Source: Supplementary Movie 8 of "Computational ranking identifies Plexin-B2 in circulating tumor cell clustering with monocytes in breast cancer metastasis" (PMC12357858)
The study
The authors study the transmembrane protein Plexin-B2 (gene PLXNB2, or PB2) in breast cancer. They lower or remove it in tumor cells and test what this does to the cells in culture and in mice, including whether the cells gather into clusters, defined as two or more cells.

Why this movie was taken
It is one of three matching movies of MDA-MB-468 cells, a human triple-negative breast cancer line: control siRNA, a pool of PLXNB2 siRNAs, and one individual PLXNB2 siRNA. This is the individual one (siPB2-10). For this assay, the methods describe cells separated into a single-cell suspension and 20,000 plated per PolyHema-coated well of a 96-well plate, then followed in an IncuCyte live-cell imager. Single panel, grey transmitted-light view, no fluorescent marker shown. The file has 9 frames; no clock is printed and the frame interval is not given (the methods mention monitoring for 24 h). Scale bar 300 µm; field 1.70 x 1.27 mm.

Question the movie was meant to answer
How are MDA-MB-468 cells given this PLXNB2 siRNA arranged over time in suspension, and do they group, and to what extent?

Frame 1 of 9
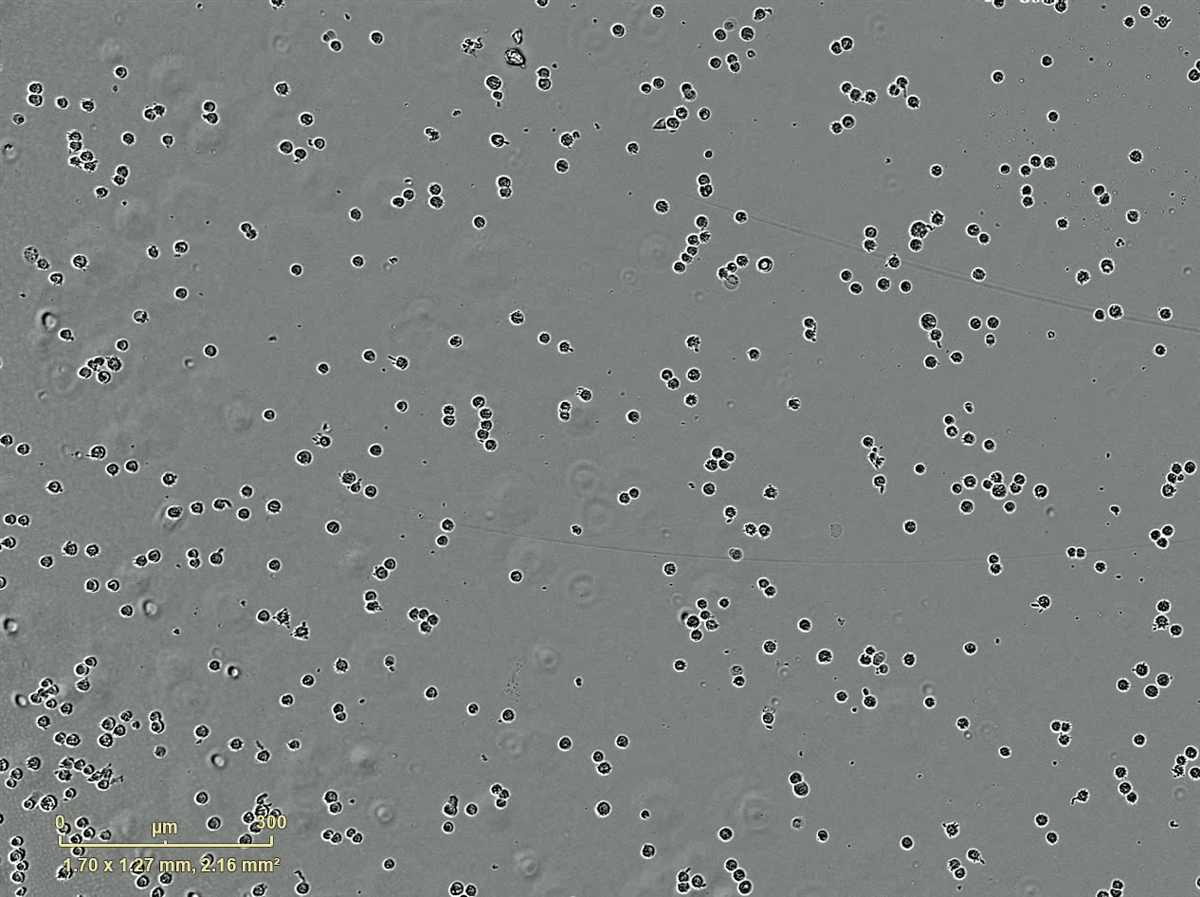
These are MDA-MB-468 cells, a triple-negative breast cancer line with epithelial traits, held off a PolyHema coating that denies integrins a substrate. With nothing to spread on, cells can gain lasting adhesion mainly from one another. In suspended carcinoma cells generally, chance contacts are first held by surface adhesion molecules, then strengthened as cadherins and cortical actin reorganise, turning loose touches into compact clusters. Plexin-B2 is a semaphorin receptor whose cytoplasmic part regulates Rap/R-Ras and Rho GTPases, and in human embryonic stem cells its loss makes colonies less compact and cohesive (PMC8517024), so it could affect adhesion and cortical tension. The siRNA should lower it, and the assay asks whether the cells can still gather; knockdown itself is not visible here.

At the start, the population is dispersed into singles, pairs and small groups. Roughly 400 cells, about 15–20 µm across, have settled as separate spheres, while a few blurred bodies still float above them. None has flattened, as expected on this coating, but freshly settled cells would be round anyway, so this does not yet test it. Many have rough outlines or short projections, probably blebs or membrane protrusions common after detachment, though some may be stressed or dying cells. Nearly half stand alone; the rest touch or nearly touch a few neighbours, and the cells lie more densely toward one corner. Group members keep distinct round outlines, so they have little shared contact; incomplete dissociation, settling side by side or early adhesion could each explain them. Pairs already meet the study's definition of a cluster, so the baseline is not zero.

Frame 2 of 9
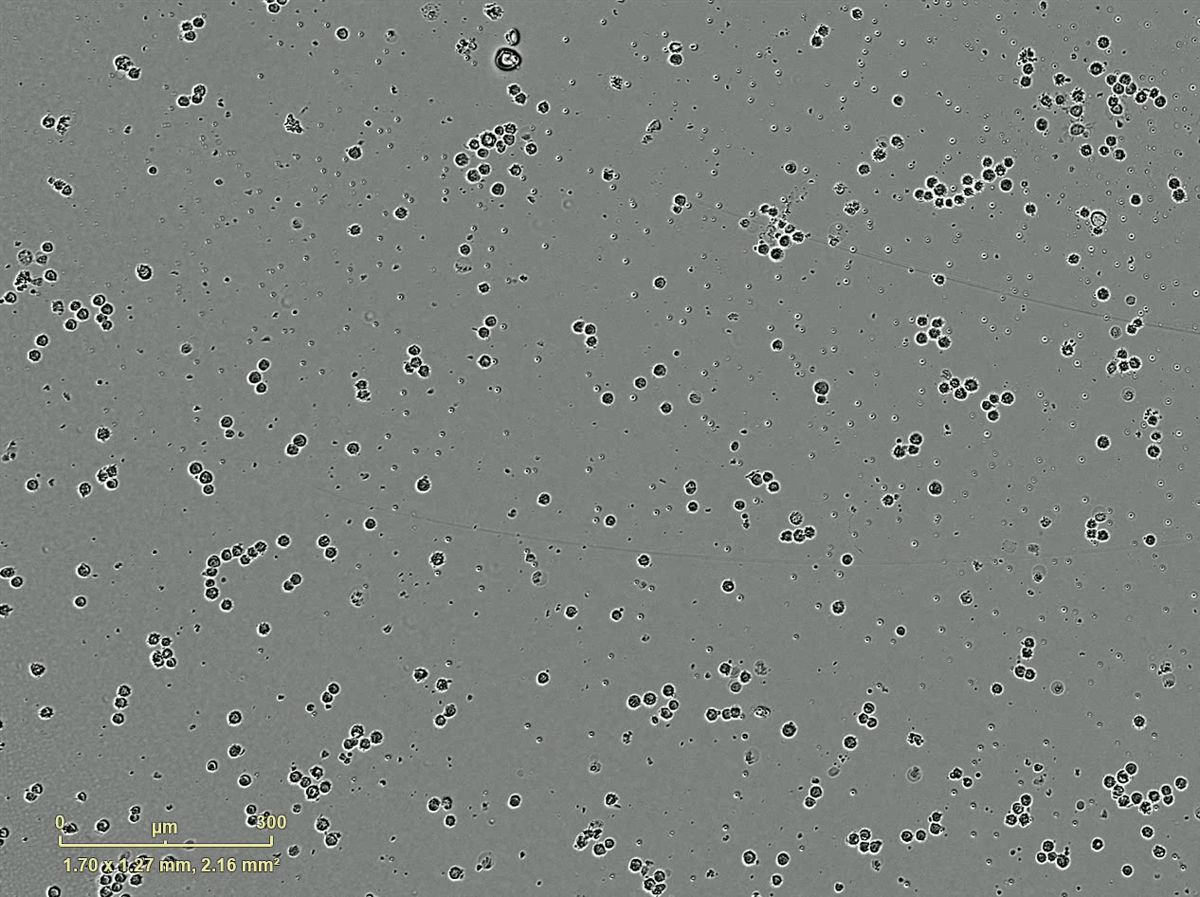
The cells are drifting together into loose strings and patches, but have not yet pulled those contacts into compact clusters. Almost no cell keeps its former position. The starting crowd has thinned to about half, while a loose patch of about 25–30 cells has appeared in the diagonally opposite corner. The cells were therefore unanchored over this interval, and fluid motion probably brings them together. One string now has about fifteen cells, a second, curved one has eight or nine, and other patches hold about ten or more, alongside many singles and pairs. Their members remain round, some with gaps between them, so contacts are small or absent: weak early adhesion or simple co-drifting could explain this. Compaction would need junctions to widen and cortical tension to be redistributed; whether low Plexin-B2 limits that step cannot be judged from this movie alone.

Small particles a few micrometres across now lie among the cells, and the earlier blurred bodies are gone. Similar particles appear in the control-siRNA well, so they are not specific to this knockdown; late-settling debris or coating texture probably contributes, though shed blebs or death fragments are possible. A few pale, granular cells look damaged or dying.

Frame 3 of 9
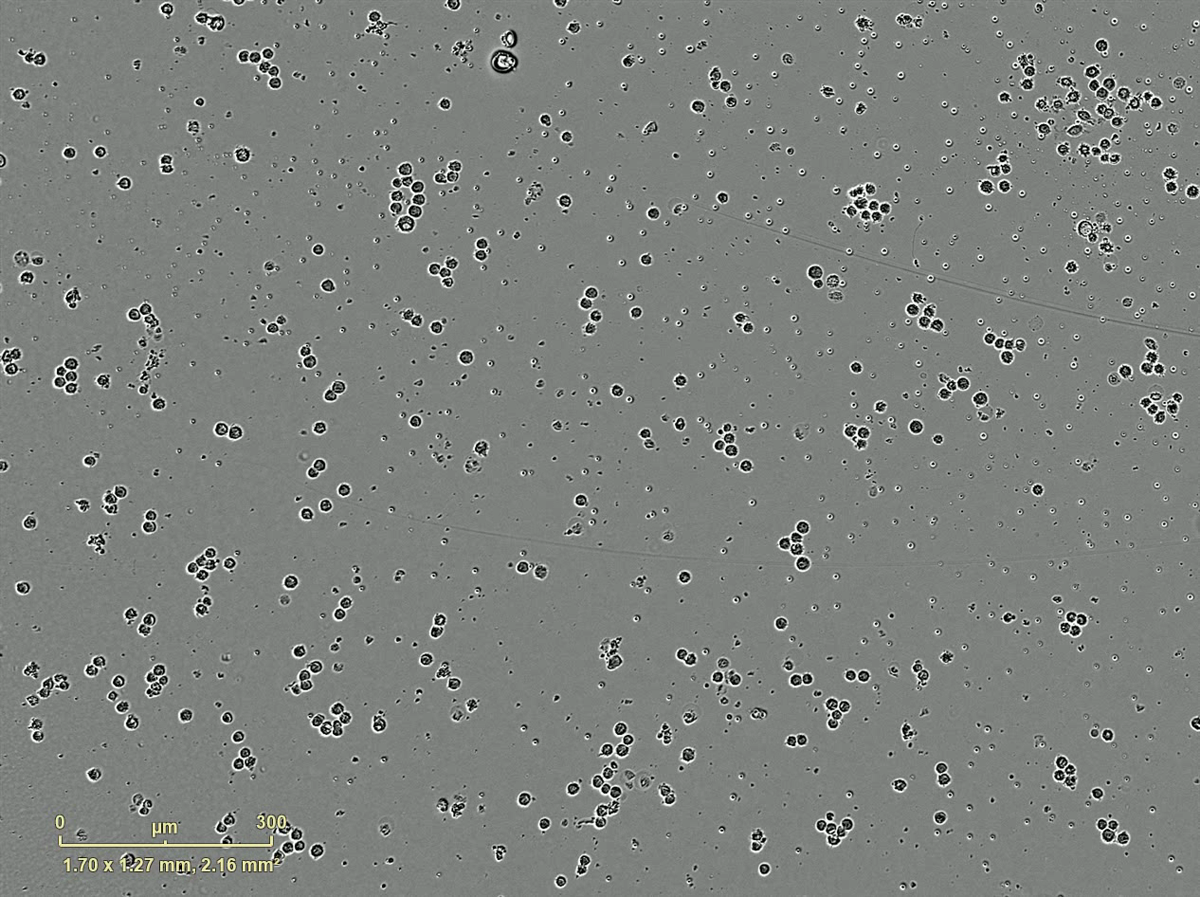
The cells are repacking locally into small, denser groups, but still not compacting into tissue-like aggregates. Several knots of about five to ten cells now sit closer than the strings did, yet the share of cells in groups of five or more, outside the stationary patch, is about the same as before. The fifteen-cell string near that patch is gone, with a tighter group of about ten not far away. It could have folded or broken up; cells move too far between frames to trace.

A large cell with a small partner seems to reappear as the same pair over 150 µm away. Real adhesion would keep them together, but two neighbours carried by the same flow would also stay paired. Even in the knots, members stay round with scalloped margins, so junctions probably have not widened enough to flatten neighbours together.

The loose patch opposite the starting crowd keeps much of its arrangement and has gained some cells, while the rest of the field rearranges almost completely. Its members are probably held by the plate as well as by each other: a few are oval or spiky, perhaps stressed or snagged on imperfect coating. Many singles and pairs remain, alongside pale, granular, probably dying cells.

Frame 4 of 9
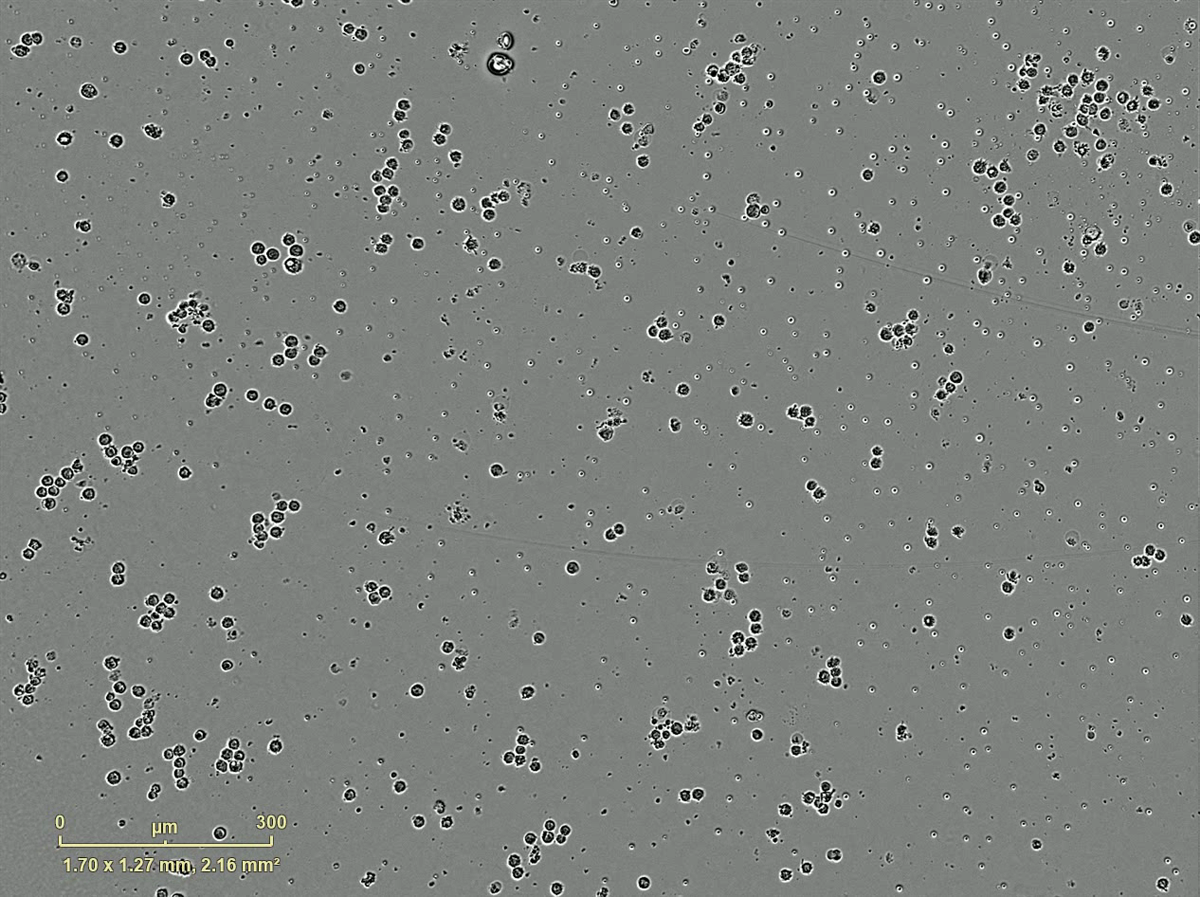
The cells continue to collect into small, open groups, and widening of their junctions is still not evident. Near the side opposite the crowded corner, several groups of about six to nine cells now lie where pairs, trios and smaller knots were more common. Some are branched or chain-like, with gaps between members. Existing groups probably meet while drifting and stick where they touch, and drift may also simply have carried ready-made groups in. Neighbours still look like touching spheres, so adhesion, if present, probably acts over small patches without the cortical remodelling that would round the group up.

In the crowded corner, several cells or their close counterparts keep nearly the same places while most of the field rearranges. This supports local snagging or weak attachment there, so that patch is poor evidence for cell–cell clustering. Many singles, pairs and granular, probably dying cells remain. Grouping therefore persists under this siRNA, but its relative strength needs the control movie.

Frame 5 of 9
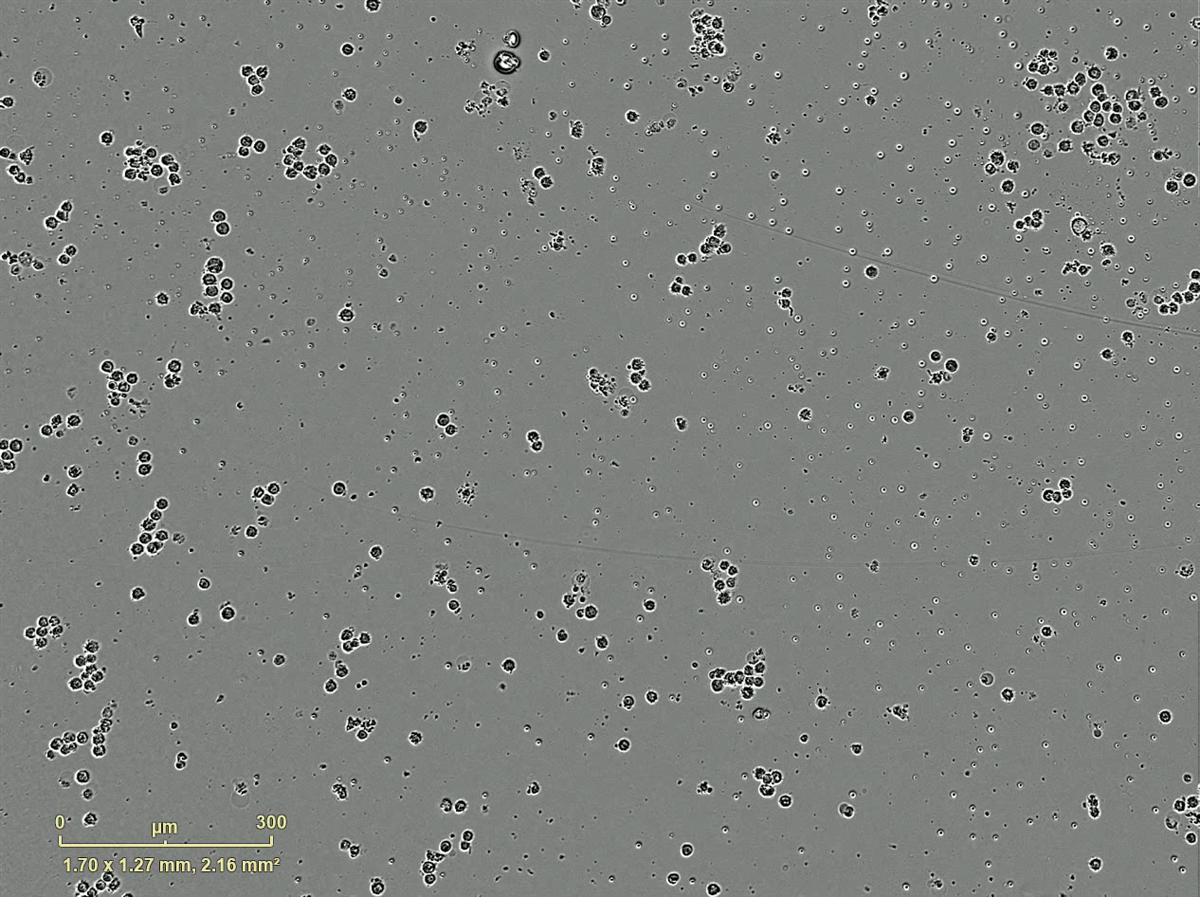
The cells are building somewhat larger groups, probably because small clusters meet while drifting and stick. Two groups of about ten or more cells now lie near the upper left, and a third of about a dozen lies below mid-field, where several groups of four to eight were scattered before. The exact mergers cannot be traced, and drift could have brought some groups in.

One loose group near mid-field stays almost in place, with its members slightly rearranged. That suggests contacts flexible enough for cells to roll or shift against one another, although a faint line beside it could mark a surface flaw that snags them. The crowded corner also persists, again consistent with local attachment.

Even the larger groups keep open gaps and scalloped edges, so growth by addition still outpaces compaction. Singles and small groups remain common, and granular fragments, probably from dying cells, cling to some groups; this debris may bridge cells or make clusters look larger than their living membership.

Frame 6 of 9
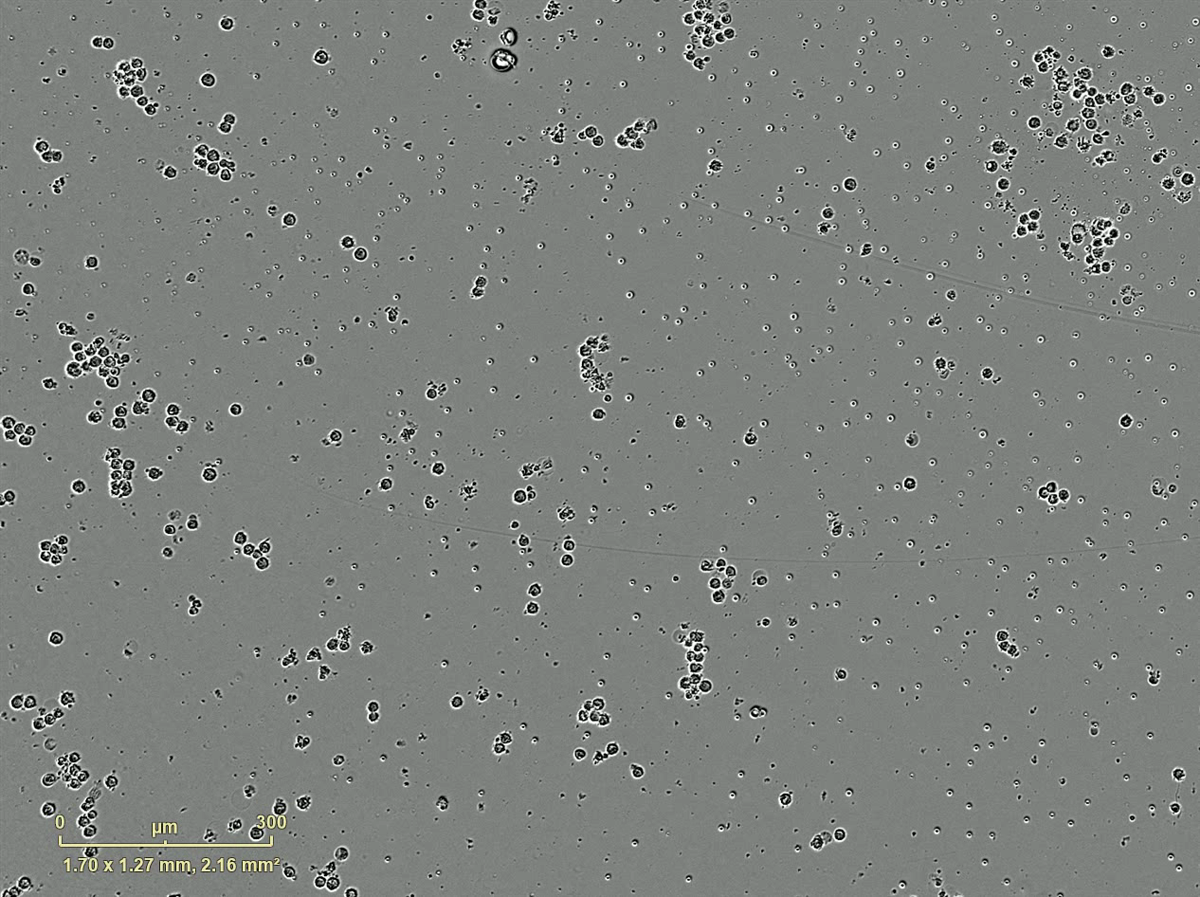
The cells keep adding to small groups, but the groups remain loose and easily reshaped. On the left, a patch of about fourteen cells now sits where one of about eight lay. It could be a merger or a group that drifted in, because the open ring and other groups nearby have moved beyond tracing. Below mid-field, the dozen-cell group, if the same one, has changed from a sideways row into an upright chain without obviously losing members. Contacts that hold while neighbours swing around one another would fit small adhesive patches rather than broad, tension-bearing junctions.

Near the crowded corner, a large pale cell has hardly moved, yet about eight to ten cells now lie against it. A drifting group probably lodged there, so anchored cells or debris may seed some clusters. A four- to five-cell group at mid-height on that side also stays put, suggesting local attachment there too. Singles and pairs remain common, and cell outlines remain round, so compaction is still not evident.

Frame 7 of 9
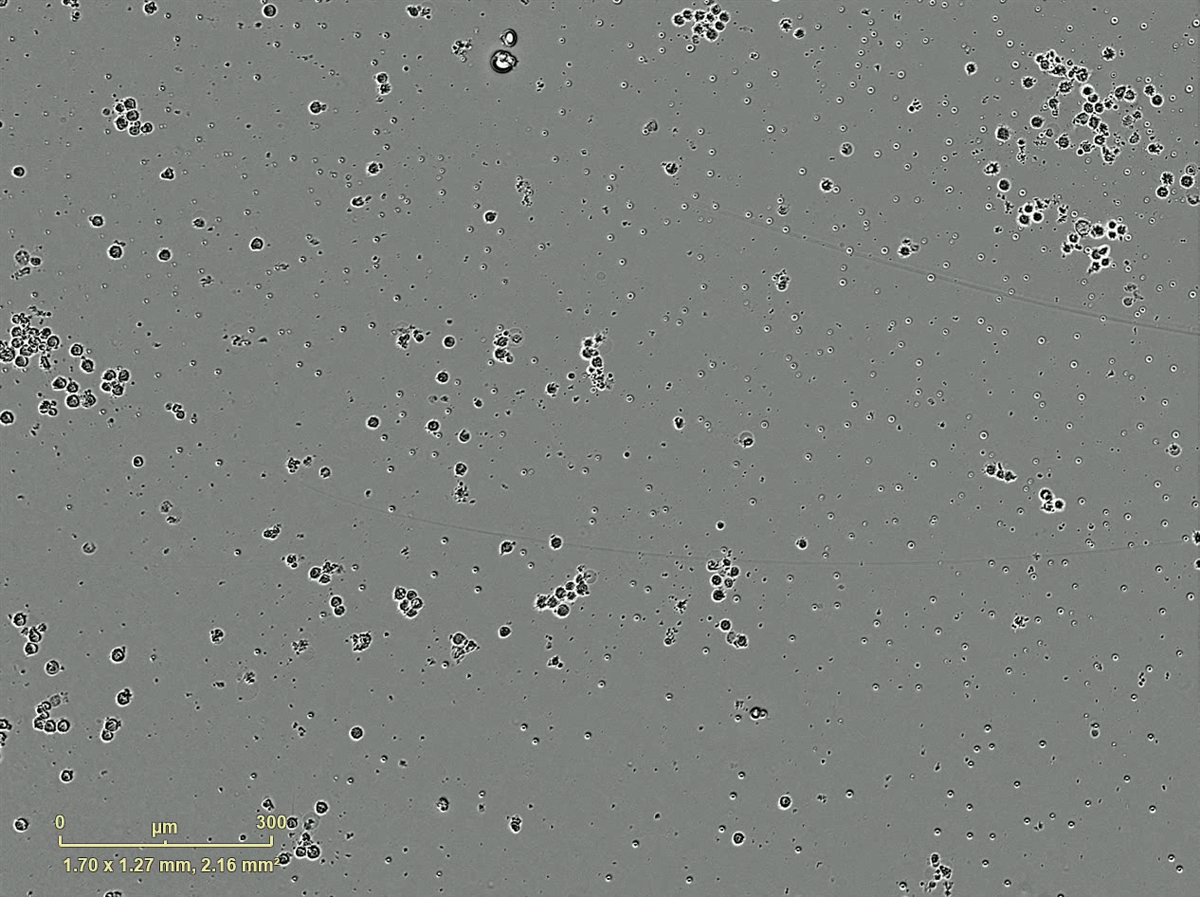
The cells are mostly being carried around, repacked and lost from view, with no clear gain in clustering over this interval. The area covered by cells falls by about a fifth, mainly in the half of the field away from the crowded corner. Departure, death and disintegration could each contribute; the share of cells in groups of five or more, outside the stationary corner, does not rise. The patch of about fourteen cells on the left probably reappears roughly 100 µm away, now more tightly packed and cut by the field edge. Smaller groups beside it seem to have travelled with it while still separated by gaps, so shared flow can carry non-adherent neighbours together.

The upright dozen-cell chain is gone from its place. A slanted group of about ten cells with a pale member at one end, some 200 µm away, may be the same chain turned. A snug six-cell group nearby also packs closely, but its margin stays scalloped, so the cells are nestling rather than compacting.

The crowded corner, the group around its pale cell and two mid-field groups stay in place, though members around the pale cell shuffle, again suggesting snagging. Singles and rough, probably dying clumps persist.

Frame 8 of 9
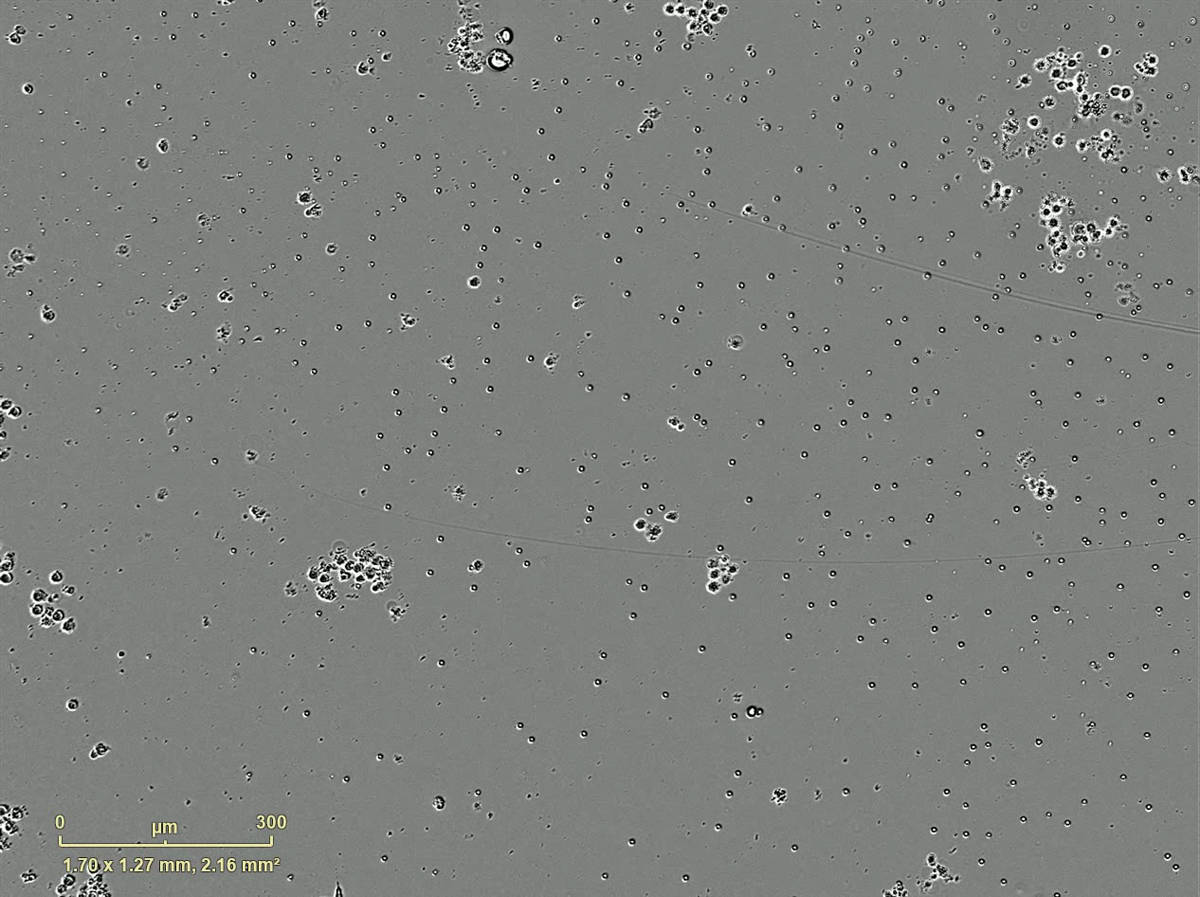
The population is now thinning faster than it clusters. Cell-covered area drops by more than a third, and by about half outside the crowded corner, while the share of those outer cells in groups of five or more hardly changes. Departure and disintegration both probably contribute: rough, granular remnants lie where intact cells were common.

The largest free group lies on the left below mid-field, where only smaller groups lay before. It has about 20 bodies in a patch roughly 120 µm wide, but its area equals only about 14 intact cells, so it is little larger than the earlier left-hand patch. Several groups may have met and stuck, but their paths cannot be followed and the patch could have drifted in. Its members are crowded yet still individually outlined, and granular fragments among them inflate the count, so clear compaction is still missing.

Beside the snagged pale cell, a column of cells now touches it where a small separate knot lay, while members on its other side have gone; this may be repacking as much as joining. At mid-height on that side, the stationary knot remains and a granular clump now lies near where a neighbouring trio was, so that trio may have died rather than merged.

More bodies in the crowded corner look granular and broken, suggesting ongoing death, although focus has shifted. Many of the small particles there keep their places while cells move, so they are probably stuck to the plate.

